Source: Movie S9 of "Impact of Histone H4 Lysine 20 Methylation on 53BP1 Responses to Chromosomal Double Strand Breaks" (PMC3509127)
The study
The authors use a multi-photon laser (780 nm) to damage DNA in a tiny volume of the nucleus of living mouse embryonic fibroblasts (MEFs), film a fluorescent fragment of the DNA damage response protein 53BP1, and test how histone-modifying enzymes affect its behaviour.

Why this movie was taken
It is the control for an experiment depleting the histone methyltransferase WHSC1 by siRNA (Movie S8). Here wild type MEFs received siRNA against luciferase (siLuc). The single grey channel is mCherry-F53BP1, the 53BP1 fragment carrying its chromatin localization domains, imaged by epifluorescence. One nucleus is shown. Two images are taken before a five-second laser exposure, then filming continues for 30 min. The printed clock runs from -01:00 to 30:00 (min:sec); 63 frames imply about 30 s per frame. Scale bar 10 µm. The paper does not explain the drawn square; it probably marks the targeted or measured region.

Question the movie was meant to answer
Does the mCherry-F53BP1 signal in the nucleus change after laser damage in control cells, and if so where, when and how much?

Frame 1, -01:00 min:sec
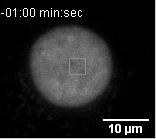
The mCherry-F53BP1 in this fibroblast nucleus is a mostly diffuse pool, held in the nucleus and not yet concentrated at any site of damage. It fills a nucleus about 18 µm across, while the surrounding cytoplasm is nearly dark. Its distribution is only mildly uneven, with faint patches that may reflect chromatin density or nucleoli, though epifluorescence blurs the depth of the nucleus together. No strong foci stand out, so this cell shows little sign of pre-existing 53BP1-marked breaks, although small ones could be missed. The boxed region, about 3.5 µm wide, is no brighter than its surroundings, which gives a clean baseline.

From other work, a double-strand break activates ATM, which phosphorylates H2AX. MDC1 then binds and brings in the ubiquitin ligases RNF8 and RNF168. 53BP1 docks on the modified chromatin through its Tudor domains, which read methylated H4K20, together with recognition of ubiquitinated H2A and oligomerization. Bound 53BP1 limits end resection and favours end joining.

The fragment carries the chromatin-localizing domains, so its local build-up would report that docking sites have become available. Luciferase siRNA should leave WHSC1 in place, so the coming laser exposure tests how quickly and strongly an undepleted cell recruits this reader, for comparison with WHSC1 depletion.

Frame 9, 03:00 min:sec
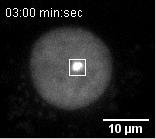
The laser first bleaches the fragment at the target, free fragment refills it, and only then does the damaged chromatin capture mCherry-F53BP1. At 00:00 the target falls to about 63% of its earlier brightness, in a gradient that fades toward the nuclear edge. By 00:30 the whole nucleus is even again, about 13% dimmer than before. The pool is therefore mobile and crosses the nucleus within 30 seconds, so diffusion does not explain the wait that follows.

Through 01:00 the target stays within the mottle of its surroundings. A patch about 1.5 times brighter appears at 01:30, reaches about twice the surroundings by 02:00 and saturates from 02:30, with a lobed core about 1.6 µm across at 03:00. Docking is confined to the targeted chromatin. The initial bleaching and the delay argue against fluorescence created directly by the laser.

The lag probably reflects building of docking sites. In another cell of this study GFP-MDC1 appears at its target within 20 seconds, and elsewhere 53BP1 lags ion damage by about 77–124 seconds (PMC3408406). The slow part is probably downstream of MDC1, at the RNF8/RNF168 step. Other work finds that ubiquitinated H2A loads 53BP1 dimers and H4K20me2 retains them (PMC7666136), so oligomerization may steepen the rise.

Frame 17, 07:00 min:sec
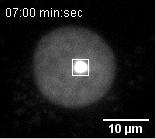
The damaged chromatin keeps accumulating mCherry-F53BP1 strongly, although its visible outline is expanding more slowly. The saturated core widens from about 1.6 µm at 03:00 to 2.3 µm at 05:00 and 2.5 µm at 07:00, and its lobes merge into a rounder body as neighbouring docking patches fill in. The unsaturated glow just outside the box, above the nucleoplasm, rises more than threefold over the same four minutes. The slowing width therefore understates continued binding, most of it hidden inside the clipped core. In other cells 53BP1 fills damage sites with a mean recruitment time of about 4–5 minutes (PMC3408406), which fits this course.

Two processes could widen the focus: γH2AX and RNF168-dependent ubiquitination spreading into flanking chromatin, or more fragment binding within the same chromatin, so that its blurred edge also saturates. This movie cannot separate them.

The nucleoplasmic pool dims by about 8% in this interval. Capture may contribute, but imaging can bleach as much: in another cell of this study that formed no focus, the pool also faded steadily.

No comparable focus forms elsewhere. The nucleus drifts slightly and the focus travels with it, as expected for a chromatin-anchored assembly. The box follows too, so it probably marks a tracked measurement region.

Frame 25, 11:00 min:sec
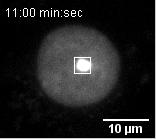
The damaged chromatin is still gaining mCherry-F53BP1, but much more slowly. The saturated core widens only from about 2.5 to 2.6 µm and stays compact and rounded, while the unsaturated glow around it rises by about one sixth. Net binding has therefore slowed without quite stopping, as binding and release approach balance. A nearly steady focus does not mean fixed molecules; exchange with the free pool is possible, and this movie cannot test it.

The focus keeps nearly the same place within the nucleus as the whole nucleus drifts, so the damaged domain shows no visible migration. From about 09:00 it sits against one side of the box because the box tracks imperfectly; this is not evidence of spread into neighbouring chromatin.

The nucleoplasmic pool changes little and remains clearly visible, so gross exhaustion of free fragment is unlikely to explain the slowing. A limited supply of docking sites is more plausible. There is no sign of dispersal yet.

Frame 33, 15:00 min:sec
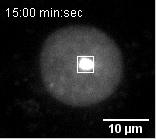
The damaged chromatin keeps its mCherry-F53BP1 assembly close to steady state. The saturated core stays about 2.6 µm across, with a long axis near 3 µm, and shows no dispersal. The unsaturated glow around it rises by roughly a tenth, so slow net binding probably continues, although a change in focus could contribute. Docking sites are still being maintained 15 minutes after the laser, and repair has not visibly reduced binding. The surrounding pool falls only about 3%, so free fragment is still available.

A much weaker spot becomes clearer near the nuclear margin, far from the damage. It was already faintly present at 11:00 and shifts about 1 µm relative to the main focus by 15:00, mostly around the nucleus by about 6°. The mottled nucleoplasm, judged without the spot, turns the same way by 3–4°. Nuclear rotation therefore accounts for much of the shift and favours a spot carried by the nucleus over a free cytoplasmic particle. It may be a small 53BP1 focus at a spontaneous break coming into the focal plane, but no break marker is imaged. It is not evidence that damage has spread.

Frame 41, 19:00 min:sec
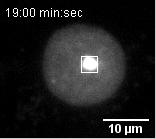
The damaged chromatin holds its mCherry-F53BP1 near a plateau. The saturated core measures about 2.7 µm across, barely wider than at 15:00, and the unsaturated glow around it does not rise. The nucleoplasmic pool dims only about 3%. Docking sites are therefore still being maintained 19 minutes after the laser, although modest gain or loss inside the saturated core would not show.

The weak spot near the nuclear margin persists, varying in brightness and sharpness. It shifts almost 1 µm relative to the main focus, at a nearly constant separation of about 9 µm, by swinging back about 6° around the nucleus. This reverses its earlier turn. The nucleoplasmic mottle elsewhere turns back by about 4° as well, so the nucleus itself rocks back and forth while the main focus, close to the centre, barely moves. A spot that follows the reversal probably belongs to the nucleus, which makes a small mCherry-F53BP1 accumulation more likely than a cytoplasmic particle. Whether it marks a break unrelated to the laser is a guess.

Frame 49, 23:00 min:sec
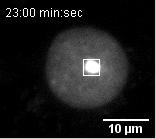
The damaged chromatin still keeps its mCherry-F53BP1 bound near the plateau, with no visible dispersal 23 minutes after the laser. The saturated core remains about 2.7 µm across, after a slight maximum near 21:00, and the glow around it is at most slightly stronger. The focus travels with the nucleus as it drifts 0.7–0.9 µm, so the assembly stays chromatin-anchored. The free pool dims by only about 4%. Docking sites therefore probably persist because many breaks, or the histone marks around them, remain unresolved; saturation could hide partial loss.

The weak spot near the nuclear margin stays crisp through 22:30 and only begins to weaken at 23:00. It hardly moves while the nucleus drifts, so it shifts about 0.7 µm relative to the main focus and ends slightly closer to the margin. It turns about 3° around the nuclear centre, and the mottle elsewhere turns 3–4° the same way, so continued rotation explains most of the lag. The spot therefore still behaves like part of the nucleus. Its weakening could be a change of focal depth as easily as release of fragment, so it does not show repair of a break.

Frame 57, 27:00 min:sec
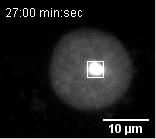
The damaged chromatin still holds mCherry-F53BP1 at the plateau 27 minutes after the laser. The saturated core stays about 2.7 µm across with no net growth, shrinkage or fragmentation, the glow around it is unchanged within its variation, and the nucleoplasmic pool dims by only about 3%. The nucleus drifts by almost 1 µm and the focus moves with it by nearly the same amount, so the assembly remains anchored to its chromatin domain. In this undepleted control, docking sites therefore persist well beyond the rapid loading of the first minutes. Unresolved breaks probably sustain them, or histone marks that outlive the breaks, but saturation would hide a modest loss.

The weak spot near the nuclear margin fades sharply by 23:30 and can no longer be followed with confidence: faint patches come and go there, and by 27:00 none stands out from the mottled nucleoplasm. Its earlier turning with the nucleus makes a nuclear spot likely, but a shift in focal depth explains the fading as well as loss of bound fragment does, so it should not be read as a repaired break.

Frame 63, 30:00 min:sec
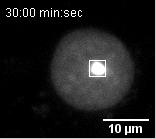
The damaged chromatin still holds its mCherry-F53BP1 assembly 30 minutes after the laser, with no visible dispersal. The saturated core remains about 2.7 µm across, and its slight rounding is within frame-to-frame variation. It moves with the nucleus over a drift of less than half a micrometre, while the nucleoplasmic pool is essentially unchanged. No distinct spot re-emerges near the nuclear margin.

Across the movie, this control cell shows immediate bleaching at the target, refilling within 30 seconds, a lag of a little over a minute, steep capture, and then slower loading. By the unsaturated glow around the focus, only about a fifth of the final excess is present at 03:00, two thirds at 07:00 and four fifths at 11:00; from about 15:00 it lies near a plateau. That course fits signalling that first builds docking sites and then maintains them, probably because breaks or their histone marks persist. The upstream steps and repair itself are not visible here. Saturation prevents a true amplitude from being read off, and the glow is only an indirect guide, so any effect of WHSC1 depletion would have to be judged from unsaturated measurements across many cells.

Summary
In this control fibroblast, laser-damaged chromatin turns a diffuse, mobile nuclear pool of mCherry-F53BP1 into one local, lasting assembly. Before damage the fragment fills the nucleus without strong foci. At 00:00 the laser has bleached the target to about 63% of its earlier brightness; by 00:30 free fragment has evened out across a nucleus about 13% dimmer. A patch appears at 01:30 and saturates by 02:30. From other work, ATM, MDC1 and RNF8/RNF168 signalling exposes ubiquitinated H2A while 53BP1's Tudor domains read methylated H4K20 (PMC7666136); building these docking sites probably explains the lag. The saturated core widens from about 1.6 µm at 03:00 to 2.5 µm at 07:00 and about 2.7 µm from 19:00 to 30:00, while the unsaturated glow around it levels off from about 15:00. After the laser step the nucleoplasm fades slowly, by about 13% from 11:00 to 30:00, through capture, imaging bleaching or both. The nucleus drifts several micrometres and the focus travels with it, as expected for chromatin-bound protein. Neither the upstream signalling nor repair is visible here.

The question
Yes: mCherry-F53BP1 first falls briefly at the target through bleaching, then accumulates strongly there, and no comparable focus forms elsewhere. The movie answers where and when clearly: bleached at 00:00, refilled at 00:30, within background variation at 01:00, about 1.5 times the surroundings at 01:30, twice at 02:00, saturated from 02:30, and still occupied at 30:00. It answers how much only partly. The displayed focus, about threefold above the nucleoplasm, is clipped and so a lower limit. The glow around it suggests that only about a fifth of the final excess is present at 03:00 and two thirds at 07:00. One cell shows that recruitment occurs with luciferase siRNA, but not how variable it is or whether WHSC1 depletion changes it.

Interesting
1. Free fragment refills the bleached target within 30 seconds, yet clear capture waits until 01:30. Arrival is therefore not limiting, and site building probably is; GFP-MDC1 in another cell of this study appears within 20 seconds. The refill and lag are clear; their molecular cause is a guess. Unsaturated imaging at one-second intervals, with MDC1 and RNF168 co-imaged, and with ATM inhibition or an oligomerization mutant, would test it.

2. Binding continues after the visible outline has nearly stopped widening, and it levels off while free fragment remains visible. Docking sites or the damaged volume, rather than supply, may therefore set the final amount. I am moderately sure, because the glow is an indirect measure and focus may change. Varying the laser dose and fragment expression, staining γH2AX, and photobleaching the focus would separate site number from exchange.

3. The nucleus moves nearly 5 µm and rocks: its mottle turns about 4° between 11:00 and 15:00, then about 8° back by 23:00. The main focus keeps its place, and a faint marginal spot follows both turns, so it probably belongs to the nucleus. I am fairly sure of the rotation and unsure whether the spot marks a break. Three-dimensional imaging with chromatin and γH2AX labels would test both.

